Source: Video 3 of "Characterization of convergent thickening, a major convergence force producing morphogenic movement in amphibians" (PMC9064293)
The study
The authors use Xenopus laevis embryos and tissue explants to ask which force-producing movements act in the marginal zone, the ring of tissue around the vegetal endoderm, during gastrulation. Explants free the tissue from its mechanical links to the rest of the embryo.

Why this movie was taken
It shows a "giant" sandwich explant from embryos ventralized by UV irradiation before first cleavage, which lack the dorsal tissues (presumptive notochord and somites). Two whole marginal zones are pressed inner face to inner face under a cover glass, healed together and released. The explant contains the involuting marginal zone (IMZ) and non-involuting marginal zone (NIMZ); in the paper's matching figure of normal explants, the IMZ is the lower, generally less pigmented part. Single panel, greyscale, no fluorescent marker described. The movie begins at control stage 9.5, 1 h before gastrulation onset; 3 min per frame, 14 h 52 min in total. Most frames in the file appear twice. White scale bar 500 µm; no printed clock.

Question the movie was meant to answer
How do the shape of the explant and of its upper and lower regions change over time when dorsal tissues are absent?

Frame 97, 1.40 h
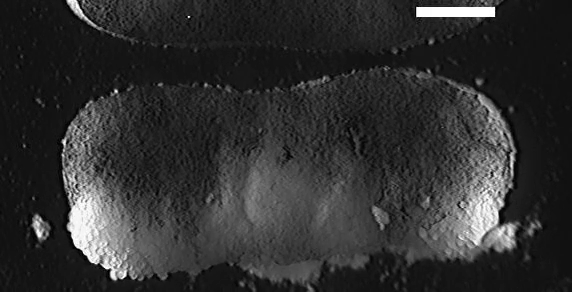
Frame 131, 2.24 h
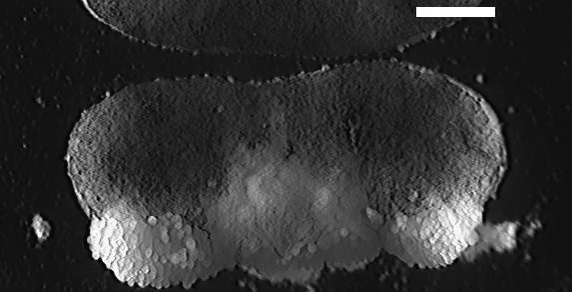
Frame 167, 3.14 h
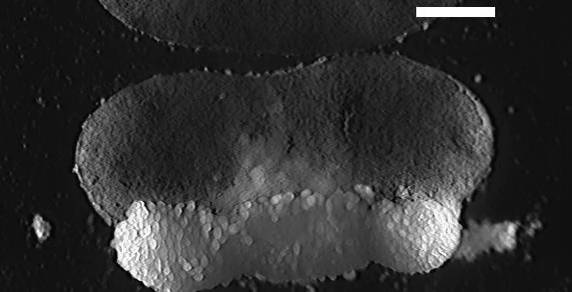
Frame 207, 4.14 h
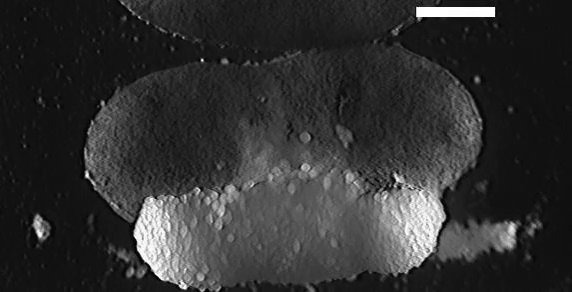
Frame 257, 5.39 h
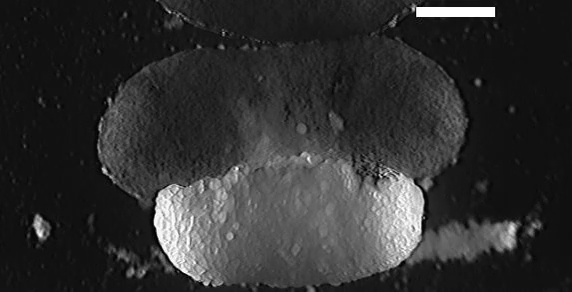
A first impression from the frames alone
IMZ convergence rate does not change as the pale-cell front sweeps and stalls. Seen: dividing the noted width losses by elapsed time gives about 10-12% per hour in each interval from 1.40 to 5.39 h. The front jumps 0.3-0.4 mm between 2.24 and 3.14 h and has stalled by about 5 h, with no matching surge or drop in the narrowing. After about 6 h the rate falls, later to about 3% per hour. Inference: circumferential narrowing and the front movement are probably separate processes, so bottle-cell contraction or endoderm spreading is unlikely to be the main driver of convergence. A roughly constant fractional rate would also suggest that deep cells work at a steady rate until the body becomes compact. Caveat: the outline used for the width changes from IMZ epithelium to rounded cells.

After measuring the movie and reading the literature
Tissue narrows steadily while its covering pulls back
In one frog tissue explant the lower part keeps narrowing at roughly 10-14% per hour while its surface layer pulls back quickly and then nearly stops, which mostly fits what the paper already reports, although tracked cells on the exposed surface stop converging sideways earlier than the outline does.

This rests on one explant. Two tests the claim needs could not be run: a second ventralized giant was not available, and bottle-cell force was not blocked in this movie. A third test leans against part of the claim. In 13 quarter-hour blocks the narrowing rate tended to be higher when the pale-cell front moved faster (rho 0.51, p = 0.07), with 15-18% per hour in the early sweep.

The broad observation survives. The outline narrowed at 10.5, 14.3, 11.7 and 13.4% per hour in successive windows from 1.40 to 5.39 h, then 6.7% and finally 2-3%. Meanwhile the front slowed from about 470 to 35 µm/h. There is a modest surge with the sweep but no drop at the stall. "Does not change" is too strong; "keeps going when the front stops" is fair.

The biology is largely in the paper. Its plot for three ventralized giants shows a similar steady decline, explants without bottle cells still converge, and its text says early convergence is independent of bottle-cell forces. It shows the surface epithelium retreating from deep tissue, and its model draws retraction and narrowing from one loss of affinity. They need not be separate processes. An earlier paper gives about 10% per hour for normal giants.

The suggestion that deep cells work at a steady rate is untested, and the visible surface does not show it. In the lower band, tracked patches converged at 13.2 and 11.4% per hour before and during the sweep, then 6.2 and -0.7%, while the outline continued at about 12%. Nearer the front the fall was smaller: in the central strip of rows 205-230, convergence was still 4.4% at 4.1-5.4 h. With the movie's real shading and imposed strains of 0, 6 and 12% per hour, tracking recovered all three closely, so lighting is an unlikely cause.

Other movies help only partly. The exposed surface stretched in 2 of 2 movies measured while the outline shortened or held still, but Video 9 later reversed, and Video 8's outline trace has a jump. Neither is a ventralized giant. The constant rate itself repeated in 0 of 2.

A possible reading is that later narrowing is rounding and thickening, with flank tissue turning out of view or cells surfacing. The paper's fixed explants do thicken most in the ventral lower zone, but this movie has no side view. What may be new is a caution, from one explant, about reading tissue strain from outline width.

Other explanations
1. Deep cells converge in the surface plane at a steady rate until compact. For: steady outline. Against: lower-band surface strain reaches zero by 4.14-5.39 h, and imposed strain is recovered under the real shading. Deeper layers are unseen. Likelihood 0.25.
2. Bottle-cell contraction or endoderm spreading is the main driver. For: 15-18 %/h during the early sweep and rho 0.51 with front speed. Against: narrowing continues after the stall, and the paper's explants without bottle cells converge. Likelihood 0.07; a partial contribution during the sweep is not excluded.
3. Front and narrowing are truly independent. For: no fall in rate at the stall. Against: the positive, non-significant correlation in 13 blocks. Likelihood 0.25.
4. Outline artefact (notch, debris, tissue rolling out of view). For: false bursts in single rows. Against: surface tracking agrees with the outline to 3.1 h within a few per cent per hour. Likelihood 0.05 before 3 h, 0.4 as a contributor afterwards.
5. Surface tracking misled by lighting. Against: the control above. Likelihood 0.05; changes of cell shape or cells emerging at the surface remain possible.

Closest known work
PMC9064293 (source, opened): same explant type, same width decline, bottle-cell removal and epithelial retreat; what is left is the timing comparison with the front and the surface tracking, both from one explant.
PMC5896886 (opened, passages): Table 1 gives about 10 %/h for unencumbered giants over 0-7 h, and its Video 3 is a ventralized giant with uniform CT; no front or surface-strain analysis in the passages read.
PMC5537356 (search abstract only): high interfacial tension in ectoderm-mesoderm separation; related mechanism only.
Keller 1981 and Hardin and Keller 1988: cited by the source for bottle-cell removal; not opened.

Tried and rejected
Single-row widths: false bursts. Front column x=255: mistracked; dropped in a check. Central 40% strain without forward-backward check: noisier. Video 8 rate at 2.3-3 h (28 %/h): edge jump. Video 9 as a matched control: release at G+1 h adds a fast early phase and it is a different construct. Video 2 with and without bottle cells: outlines touch the panel edge and jump non-monotonically, so no rate is claimed. Lighting as cause of the surface strain loss: not supported.

